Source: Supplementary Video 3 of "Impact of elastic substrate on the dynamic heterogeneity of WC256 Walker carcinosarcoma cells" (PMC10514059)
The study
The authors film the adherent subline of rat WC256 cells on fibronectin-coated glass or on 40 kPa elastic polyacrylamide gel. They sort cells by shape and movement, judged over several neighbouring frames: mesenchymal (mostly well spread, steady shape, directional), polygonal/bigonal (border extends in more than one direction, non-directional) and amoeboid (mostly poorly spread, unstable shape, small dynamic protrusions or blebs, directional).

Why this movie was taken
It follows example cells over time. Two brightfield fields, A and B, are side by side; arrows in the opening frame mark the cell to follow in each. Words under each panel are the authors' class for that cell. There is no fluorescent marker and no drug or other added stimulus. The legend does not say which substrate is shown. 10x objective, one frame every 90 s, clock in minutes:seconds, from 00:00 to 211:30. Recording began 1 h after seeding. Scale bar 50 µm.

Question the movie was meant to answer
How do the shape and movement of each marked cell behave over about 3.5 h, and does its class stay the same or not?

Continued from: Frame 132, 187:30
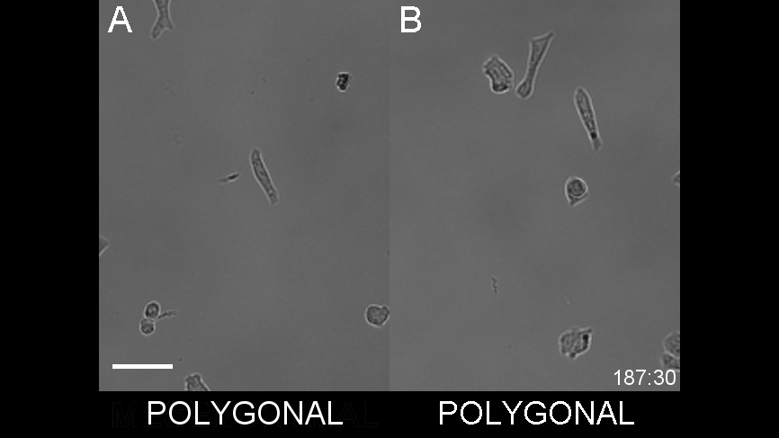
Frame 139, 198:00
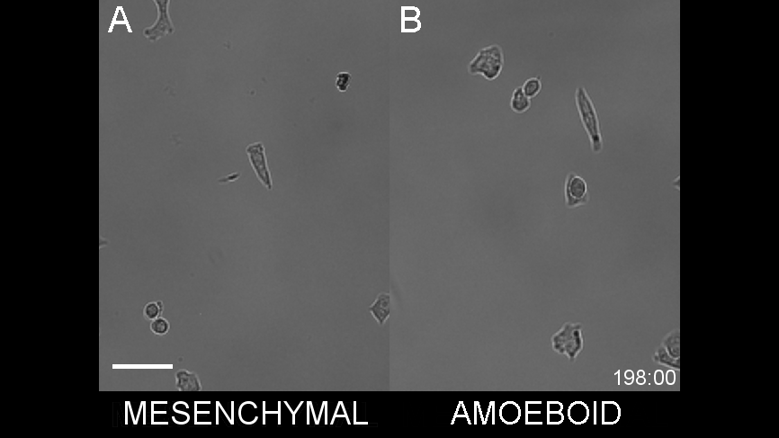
Both marked cells regain polarity within minutes, by releasing opposite kinds of end. In B, the polygonal cell's flared former front narrows to a point by 196:30 while its tip stays held, then recoils by nearly 40 µm within 90 s as the opposite end advances only about 5 µm. Front adhesions probably failed under myosin II tension. The cell compacts into a larger lobe on the old tail side and a smaller knob on the old front side, suggesting polarity reversal; its label becomes amoeboid, though sustained travel is still to be seen.

In A, the marked cell broadens one end by 195:00 and becomes mesenchymal at 196:30. Its tapered tail then retracts about 10 µm by 198:00 while the front gains only a few micrometres.

In B's rounded pair, the skirt becomes a flat, pointed body beside a still-round sphere. This favours a respreading daughter with a rounded sister on top, though one cell with a thick centre is not excluded. At A's lower left, the two bodies have become equal, smooth spheres of about 17 µm that stay in contact, and the thin arm shortens almost completely by 198:00. Their equal size and lasting separation strengthen the reading of a division there too.

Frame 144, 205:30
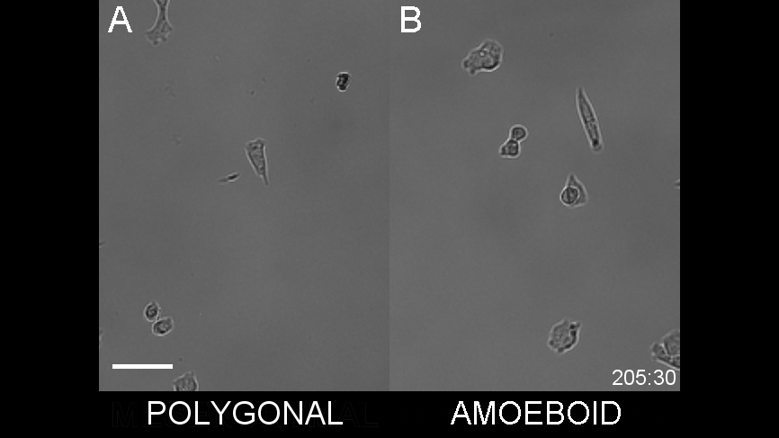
The marked cell in B turns its reorganised shape into real travel, which confirms the polarity reversal I suggested. It covers about 40 µm in 7.5 min (over 5 µm/min, slowing near the end) toward its old tail side, with the knob formed from its former front trailing at nearly constant distance. The knob stays round while the leading body changes from lobed to compact and finally puts out a pointed foot, as expected if protrusion is concentrated ahead and contraction behind. Weak adhesion probably lets the rear follow without stalling.

The marked cell in A moves only about 4 µm, front and tail together. Its broad end becomes more cornered, and its label returns to polygonal at 205:30, so its repolarisation was brief; competing front protrusions are a plausible reason.

In B's dividing pair, the sphere shifts nearly 10 µm across the flat, pointed body to overhang its edge. This strongly favours two daughters, one respread beneath a rounded sister, over a regressed furrow or a single thick-centred cell.

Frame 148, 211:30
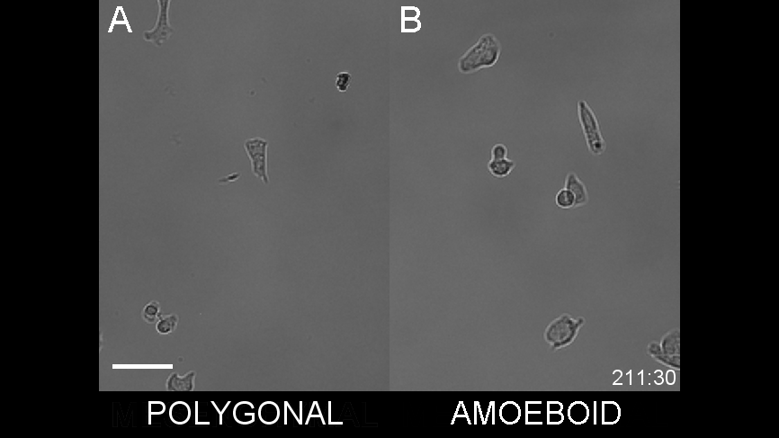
The marked cell in B stays amoeboid but now turns: its body bends its path over about 16 µm in 6 min (under 3 µm/min, roughly half its earlier pace), and its knob swings round until it trails the new direction. The pointed foot is lost and two small side points appear by 211:30, so the front is rebuilt while the knob persists as the rear. Weak rear grip probably lets the knob pivot.

The marked cell in A stays put and broadens behind its cornered front, with its tail tip held, fitting continued polygonal behaviour.

In B's pair, the sphere slides another 4-5 µm off the flat body, further supporting two daughters with unequal spreading. At A's lower left, by contrast, both bodies still touch and each now grows a flat skirt around its dark centre, so these probable daughters regain substrate adhesion at nearly the same time. The spindle nearby B's pair retracts one end by about 12 µm, mostly after 210:00, while its other end holds.

Over 3.5 h, both marked cells switched class and reverted at least once without added stimulus, so these modes are reversible states, probably set by shifting adhesion, protrusion and contractility.

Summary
WC256 cells change mode by shifting the balance between front protrusion, adhesion and contraction. In other cells these depend on Arp2/3-driven actin, integrins and myosin II; none is labelled here. In related WC256 sublines under an electric field, weakly adherent blebbing cells moved several times faster than strongly adherent ones, and blebbistatin slowed both (PMC4749172). The amoeboid cell in B travelled roughly 245 µm net by 121:30, its broad head trailed by a rear knob. It stalled when its tail held (about 49:30-69:00), jumped when the tail released (21:00-24:00, 69:00-72:00), and was thrown back once by about 20 µm (81:00). By 121:30 it was anchored and polygonal. At 196:30-198:00 its former front recoiled, and it travelled as an amoeboid cell with reversed polarity. The marked cell in A first reshaped without a front, polarised by 57:00, then crept about 50 µm net by 121:30, its tail often held. It became a stationary bar by 171:00, repolarised briefly at 196:30, then became polygonal again. Unmarked neighbours also spread, compacted and formed knobs. One in B rounded and divided (two bodies from 148:30-150:00), and one in A probably divided too (two bodies by 187:30).

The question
Neither class is fixed. By the authors' labels, A goes from mesenchymal to polygonal (150:00), mesenchymal (196:30) and polygonal (205:30). B goes from amoeboid to undefined (42:00-49:30), amoeboid (51:00), undefined (118:30-120:00), polygonal (121:30) and amoeboid (198:00). Behaviour mostly agrees: B is fast but erratic when amoeboid and anchored when polygonal, while A is slow and steady once polarised. Exceptions are A's lack of a front until about 40:30 and B's three-pronged stall at 57:00-69:00. Field B also appears in the authors' Supplementary Video 1, described as rigid glass, so B's switches occurred on a constant, stiff substrate. The movie clearly shows that these two cells switch and revert without added stimulus. It answers only partly for the population, shows no direct amoeboid-mesenchymal switch in either marked cell, and does not reveal cause.

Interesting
1. Rear release seems to set amoeboid speed: B's cell stalled with its tail held and sped up after release (21:00-28:30, 57:00-75:00). This could mean that adhesion turnover, not protrusion, is limiting. Moderately sure; A's weak advance fits, but the angular cell lost its tail by 105:00 without moving. Test with labelled paxillin, graded fibronectin and myosin II inhibition.

2. A held front can become the new rear: B's flared end narrowed, recoiled nearly 40 µm and formed the trailing knob (196:30-205:30), while the opposite end first advanced only about 5 µm. Adhesion failure may thus reset polarity before protrusion does. The reversal is clear; its cause is a guess. Test with RhoA and Rac1 activity sensors, or by laser-releasing one end.

3. Daughters may spread unequally: B's angular cell rounded, divided, and gave a flat body beneath a round sphere by 205:30, whereas the probable daughters at A's lower left both began to spread by 211:30. In other cells, contractility alters respreading after mitosis (PMC7614879). B's sphere could be delayed, dying or simply lacking substrate contact because it sits on its sister; unequal adhesion inheritance is speculative. Test with nuclear and membrane labels, a viability dye and confocal stacks across many divisions.

